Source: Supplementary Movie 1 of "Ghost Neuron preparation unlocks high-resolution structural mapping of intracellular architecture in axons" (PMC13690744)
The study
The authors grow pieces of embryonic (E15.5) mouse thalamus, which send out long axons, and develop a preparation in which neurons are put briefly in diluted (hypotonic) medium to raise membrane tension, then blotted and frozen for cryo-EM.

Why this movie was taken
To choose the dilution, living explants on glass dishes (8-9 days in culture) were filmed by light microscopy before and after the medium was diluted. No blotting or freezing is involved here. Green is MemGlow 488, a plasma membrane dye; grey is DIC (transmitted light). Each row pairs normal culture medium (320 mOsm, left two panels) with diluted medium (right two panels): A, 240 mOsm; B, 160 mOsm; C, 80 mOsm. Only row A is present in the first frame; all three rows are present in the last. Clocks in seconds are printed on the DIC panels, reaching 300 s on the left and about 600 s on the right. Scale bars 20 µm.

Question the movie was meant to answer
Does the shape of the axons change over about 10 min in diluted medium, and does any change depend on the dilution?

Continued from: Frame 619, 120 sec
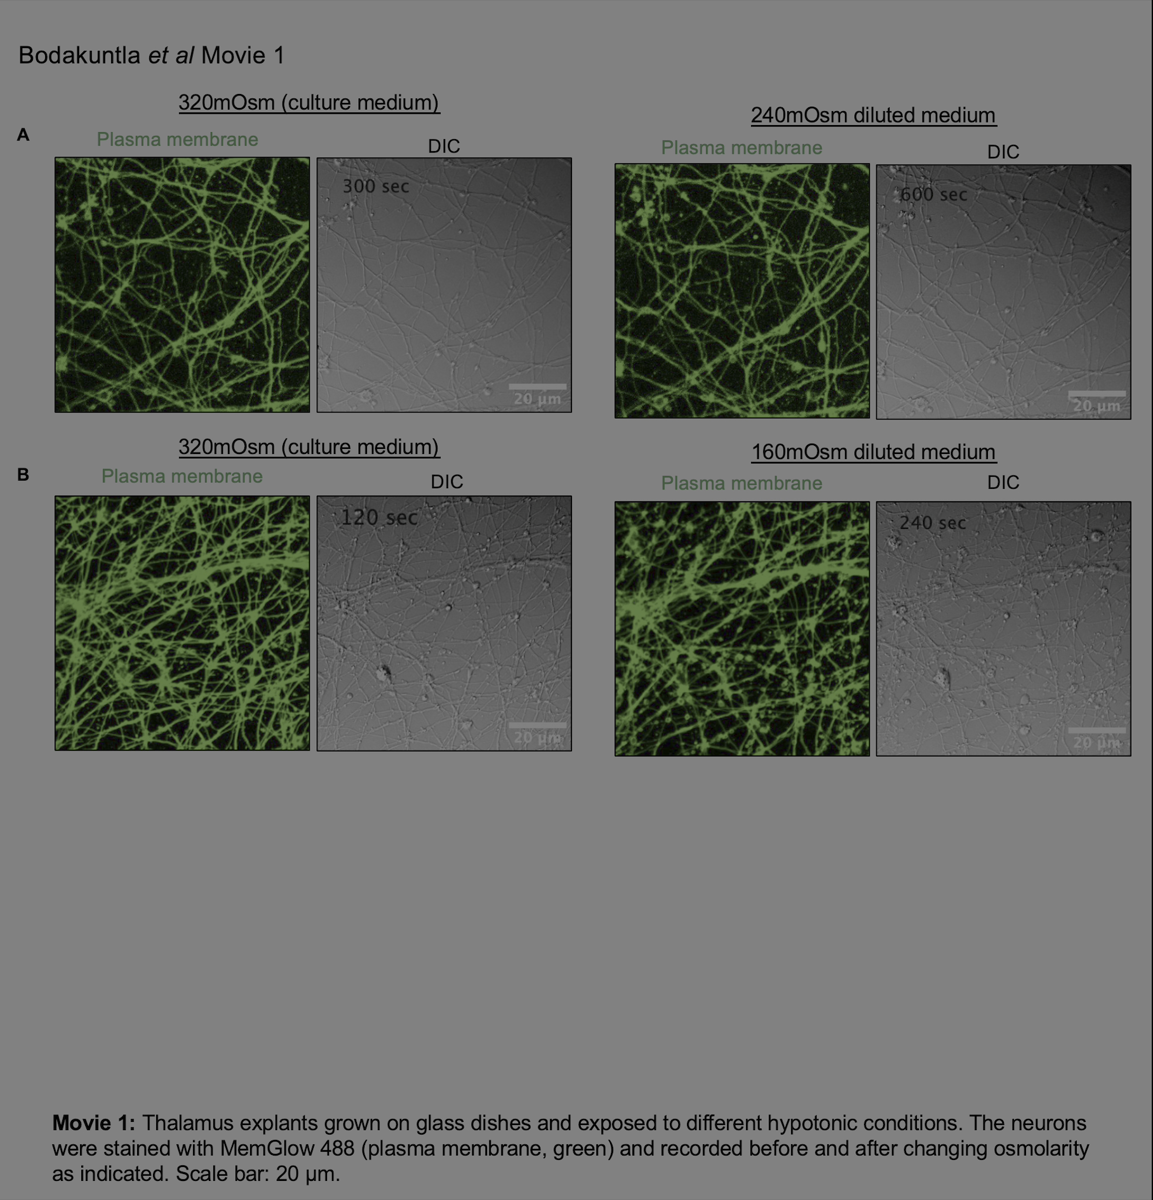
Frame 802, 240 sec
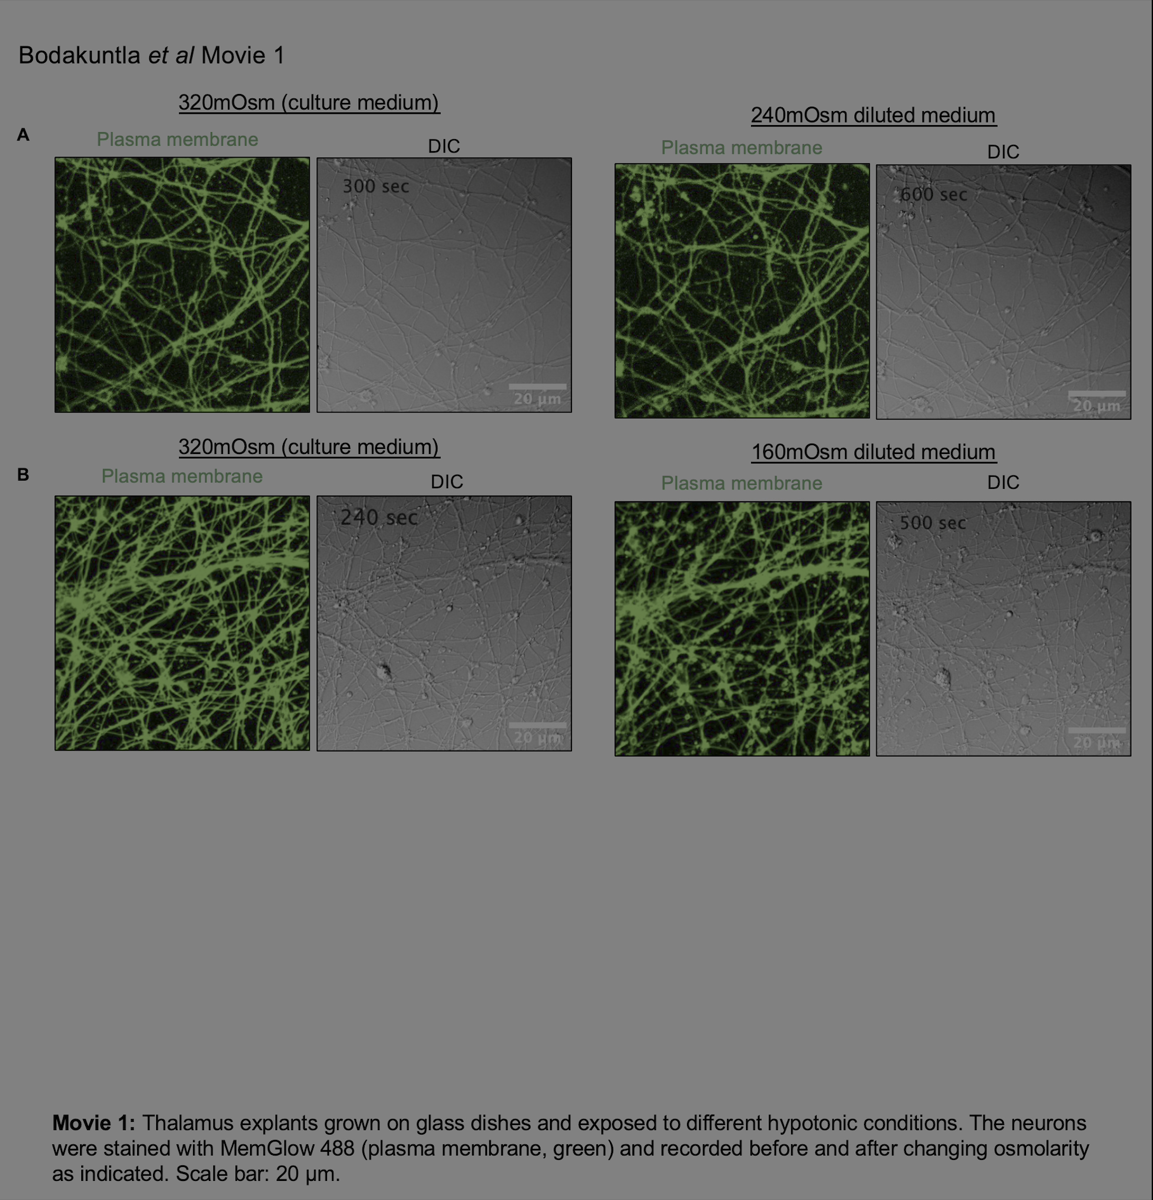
The thalamic axons in 160 mOsm medium hold their beaded shape. From 240 to 500 s many rounded beads persist in MemGlow along fine axons, and their number and contrast do not clearly change. The thick bundle and the crossings keep their places, and no new breaks can be seen. Axons at 240 mOsm smoothed over about five minutes and kept far milder swellings, so the lasting shape change depends on dilution in these fields.

A plateau suggests that water flow has nearly balanced, but that volume, membrane area and cytoskeleton no longer favour a uniform tube. Beads may persist because tension remains raised, or because local cytoskeletal rearrangement, such as microtubules splaying inside a bead, holds them open; MemGlow cannot tell these apart. Beads that last ten minutes need not be permanent: in cultured hippocampal axons, varicosities raised by fluid pressure take more than 20 min to half recover, and larger ones are less likely to recover completely (PMC7886671).

Axons in 320 mOsm medium remain unbeaded to 240 s.

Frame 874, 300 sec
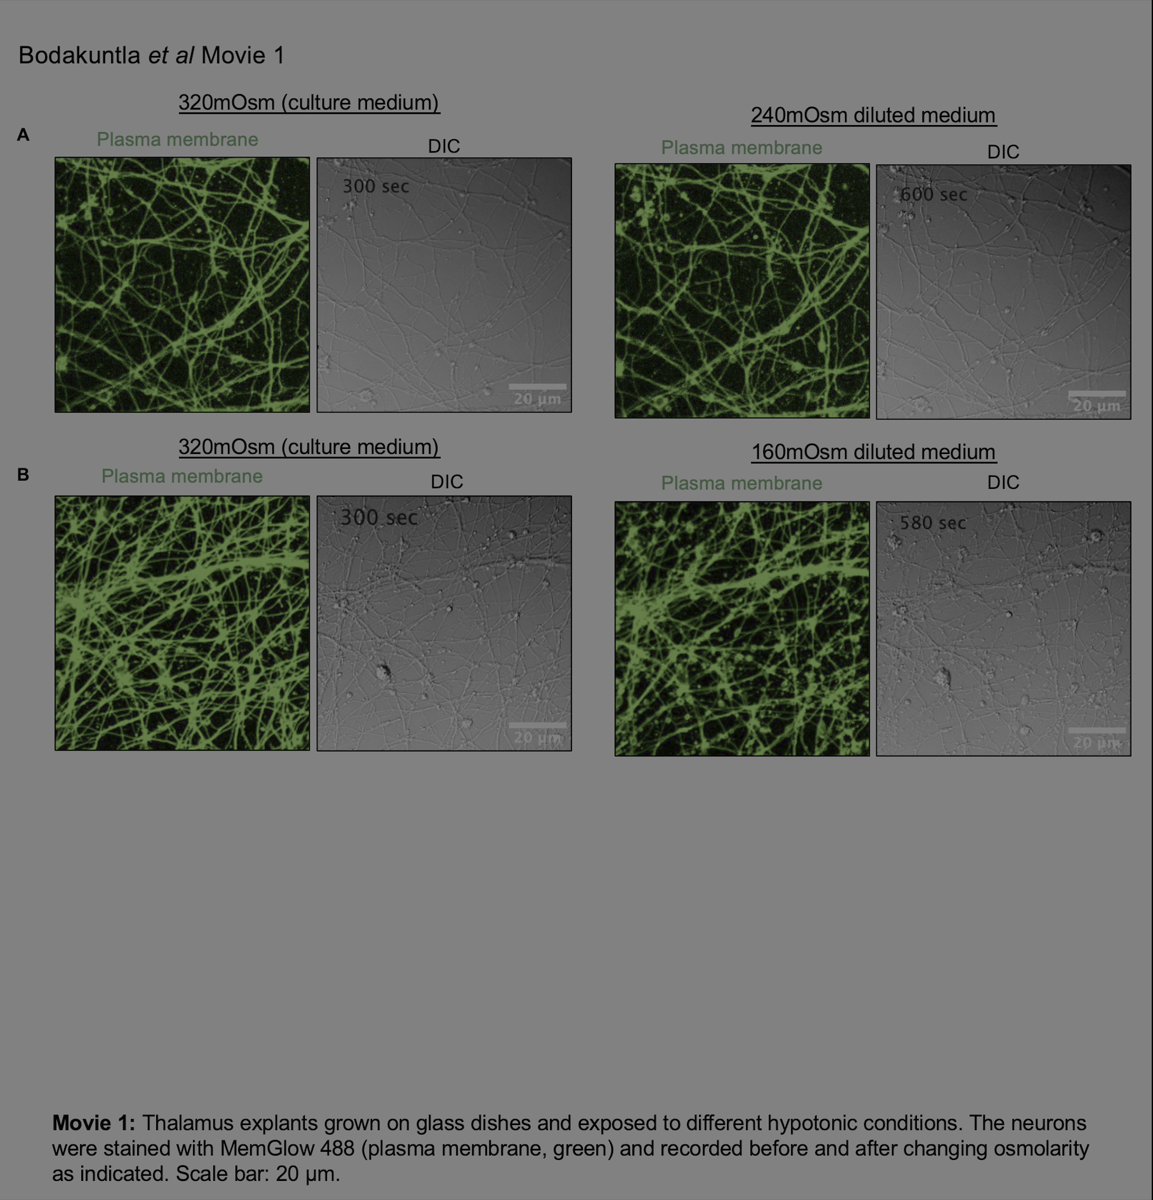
The thalamic axons in 160 mOsm medium stay beaded to the end of their recording, with no clear change from 500 to 580 s. MemGlow still shows many rounded beads along the fine axons, while the thick bundle and the crossings hold their places. The beaded share of the membrane signal is still nearly twice that in 320 mOsm, close to its value in the first diluted frame, so a changed shape at this dilution outlasts the mild response at 240 mOsm. Axons in 320 mOsm medium remain unbeaded to 300 s.

The beads also do not visibly merge into fewer, larger ones, although single beads are hard to follow in this dense field. In a simple fluid-filled membrane tube, small beads would tend to drain into large ones. Their stability suggests that the cytoskeleton, or attachment to the glass and neighbouring axons, pins them in place. MemGlow cannot show whether cytoplasm still flows through the necks or whether microtubules inside them are intact.

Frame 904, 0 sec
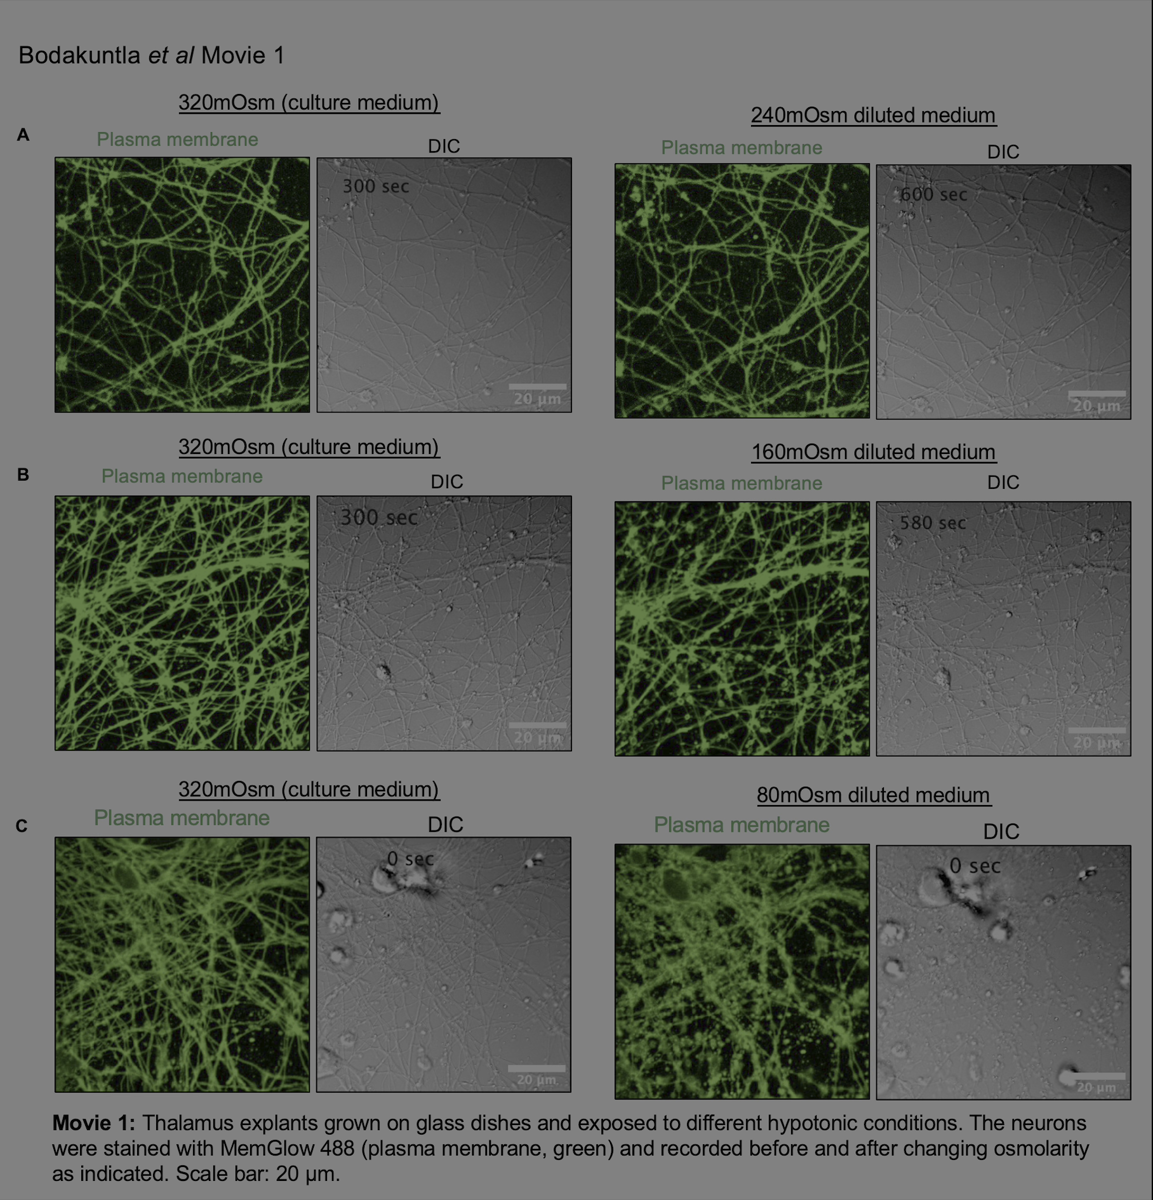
Thalamic axons in 80 mOsm medium are already strongly beaded when this clock starts, more so than at 160 mOsm. In 320 mOsm this third, very dense field is mostly continuous fibres, with some rounded swellings in its sparser part, so not every bead is new. After dilution MemGlow shows many more beads, often in rows, and in DIC most fine axons have become lines of small bumps or can no longer be traced. Some focus change is likely, but the beads appear in both channels. Thicker bundles still keep their courses.

The fourfold dilution probably brought in water faster than ion loss or membrane reserve could compensate, as expected from the larger area demand. Stretch-driven calcium entry might also weaken spectrin and microtubules, but nothing here reports it. On several fine axons, thin membrane threads can still be traced between beads, so those axons are joined. Elsewhere no thread is seen, and necks thinner than light microscopy resolves could still be present, so fragmentation is neither shown nor excluded. Recovery over the next minutes would favour connected axons.

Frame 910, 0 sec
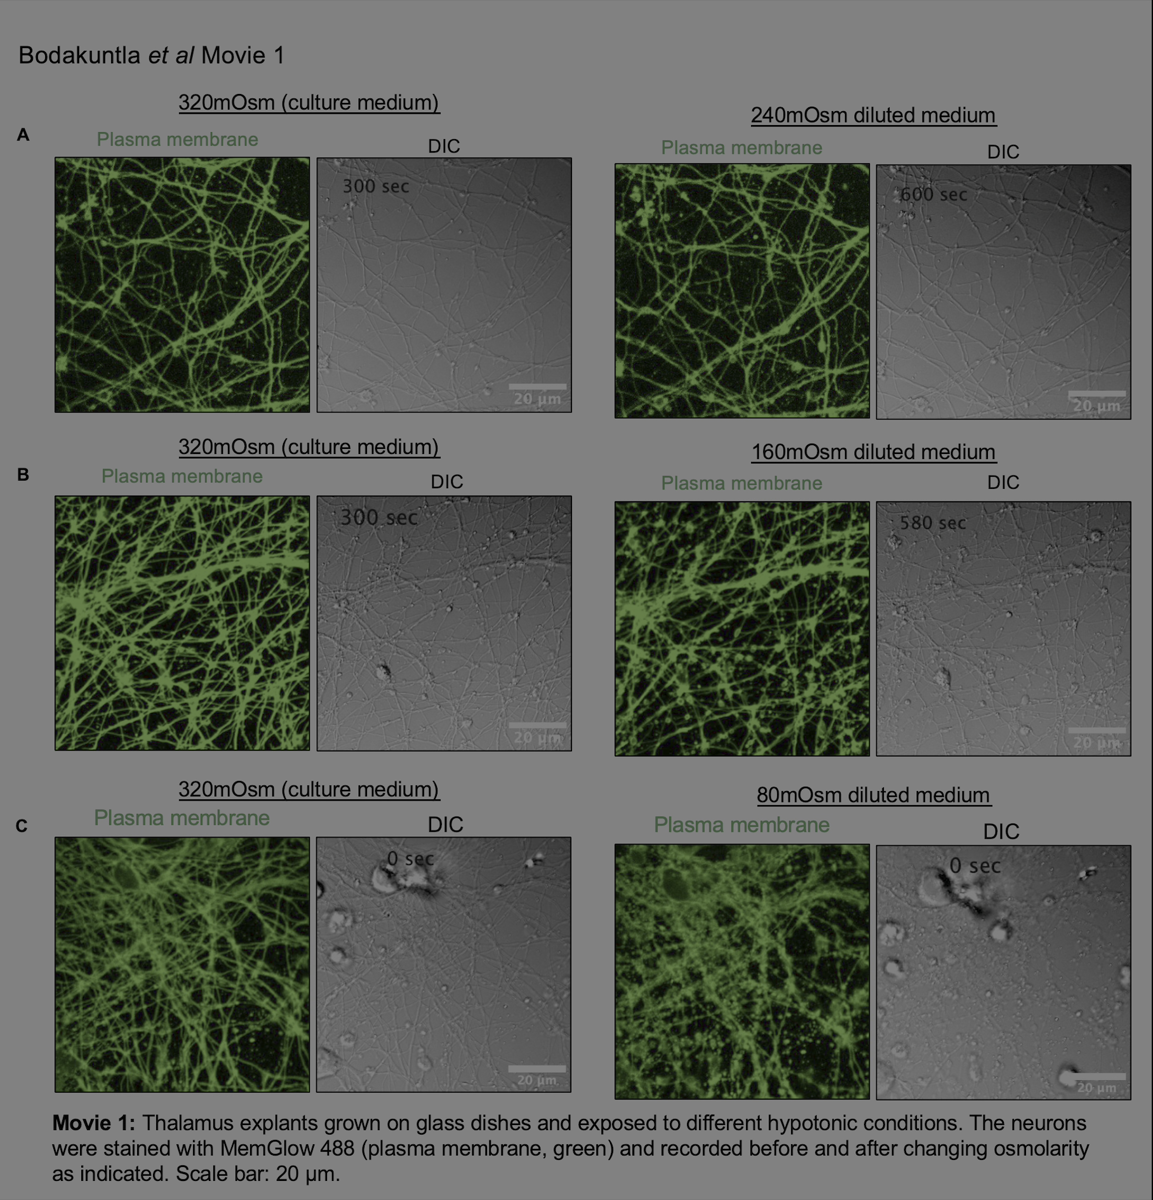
The thalamic axons in 80 mOsm medium have not yet been followed any further: the clock still reads 0 s, and MemGlow and DIC show the same heavily beaded fine axons, with thicker bundles on their courses, as before. This is a held image rather than a stretch of physiological time, so the unchanged beads say nothing about whether the axons are stable, recovering or breaking up. The 320 mOsm axons of this field are likewise still at their own 0 s.

The beading is therefore only known to arise at some point between the 320 mOsm recording and the first diluted image. The informative period should be the next few minutes, when axons at 240 mOsm slowly smoothed and those at 160 mOsm stayed beaded. If the 80 mOsm axons hold or worsen, the membrane and cytoskeleton have probably been pushed beyond what they can reverse on this timescale.

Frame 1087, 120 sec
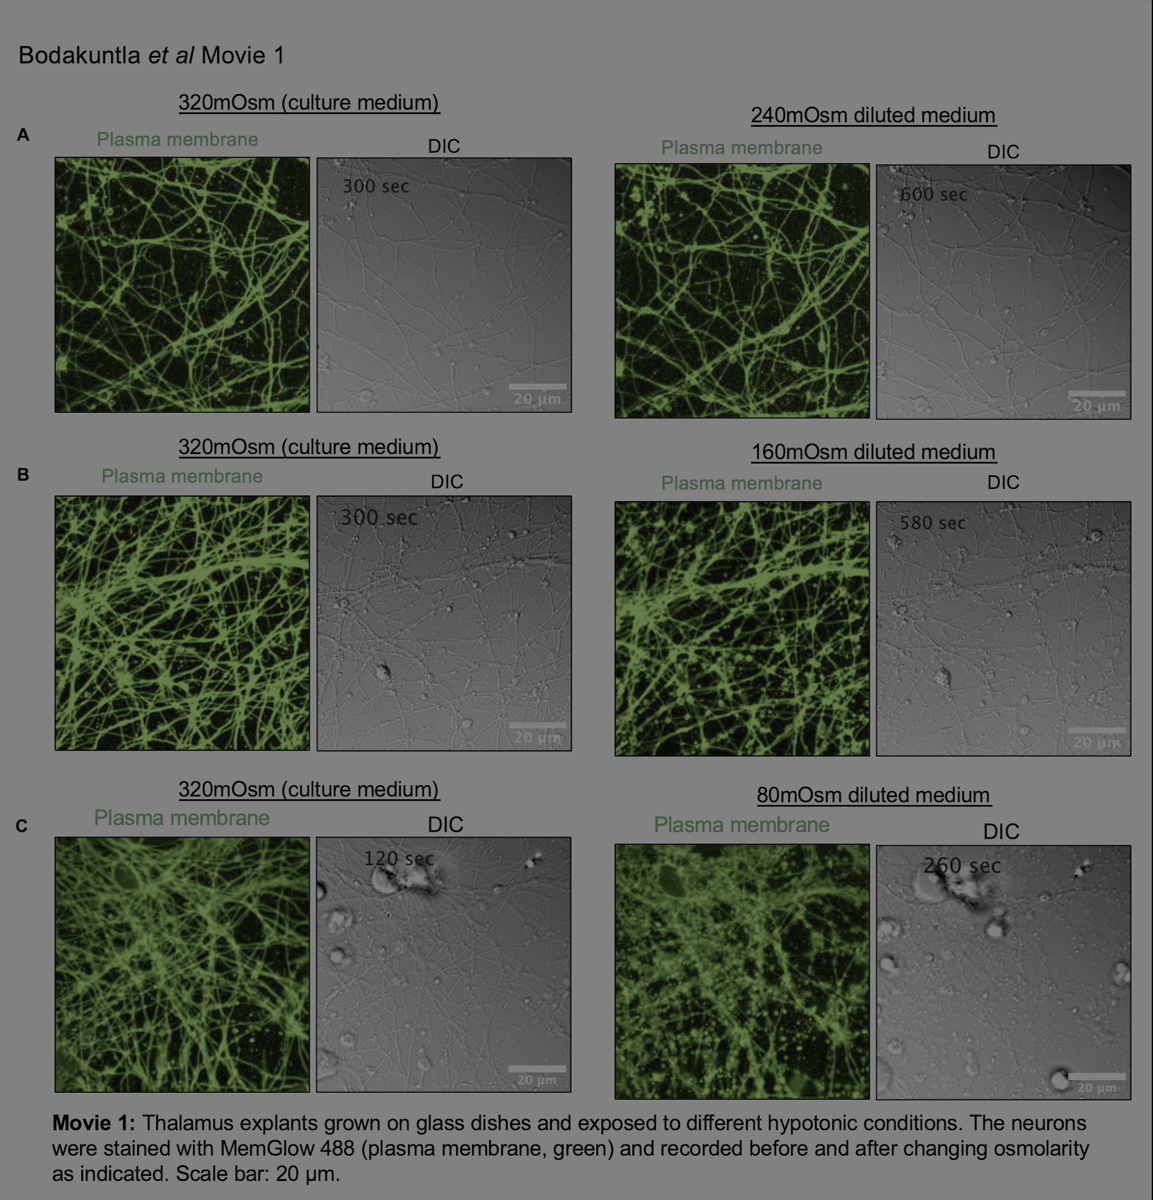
The thalamic axons in 80 mOsm medium become more beaded over 260 s, instead of recovering. Many thin membrane threads between beads fade or thin while the beads keep their places, so the beaded share of the MemGlow signal rises by about a third. The rise is gradual and occurs across the whole field, and DIC does not regain the continuous lines seen before dilution. Thicker bundles keep their courses. The field also drifts slightly, and a small focus change could exaggerate the fading of the thinnest threads. Axons in 320 mOsm medium remain fibrous to 120 s, with no comparable trend.

To regain their original volume, axons would have to lose about three quarters of their solute at 80 mOsm, against half at 160 and a quarter at 240. Much of that solute is organic and probably leaves slowly, so ion channels alone probably cannot correct this in minutes. Thinning threads suggest that membrane or cytoplasm still moves from necks into beads, perhaps as spectrin or microtubules give way. Some necks may have broken, but a thread too thin to see looks the same, so fragmentation remains unresolved.

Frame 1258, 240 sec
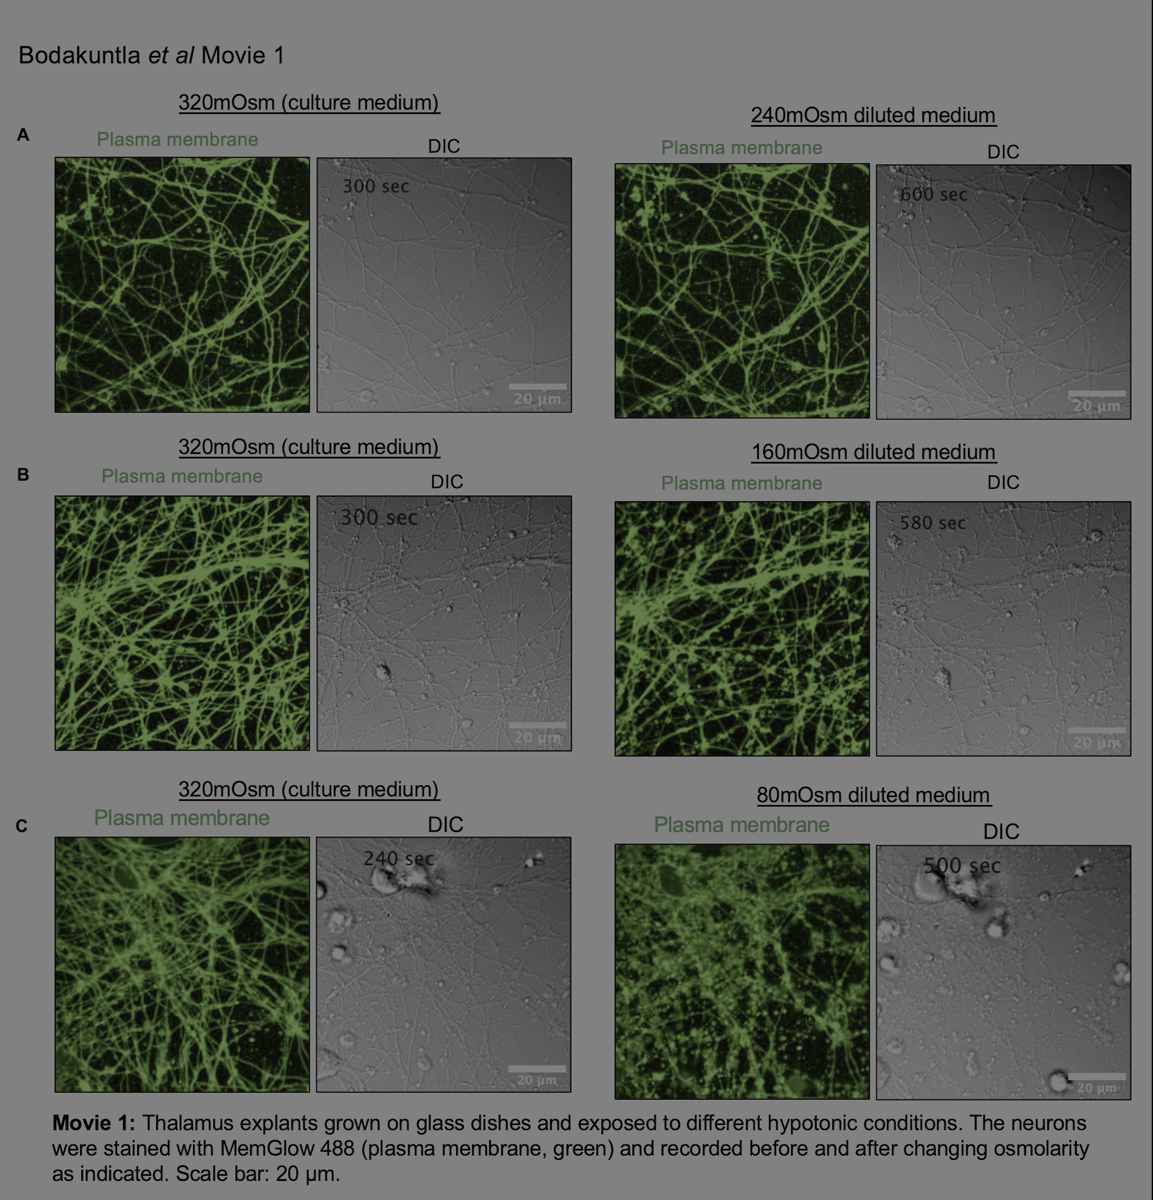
The thalamic axons in 80 mOsm medium stop worsening and remain heavily beaded from 260 to 500 s. The beaded share of the MemGlow signal, which rose over the first four minutes, now levels off at about twice that in 320 mOsm. Rows of beads stay along the former fibre paths, DIC regains no continuous fine lines, and thicker bundles hold their courses. Axons in 320 mOsm medium stay fibrous to 240 s.

Water probably finished its main entry long before this interval: a tube about 1 µm wide has so much surface for its volume that it should near osmotic balance within seconds to a minute or so. The slower rise in beading before this plateau therefore probably reflects membrane and cytoskeleton rearranging after swelling, rather than slow filling. The beads do not visibly burst or scatter, but attachment to the glass could hold even separated pieces in line, and small membrane tears can reseal unseen. Calcium-driven degeneration often takes longer than ten minutes, so this stability does not establish survival.

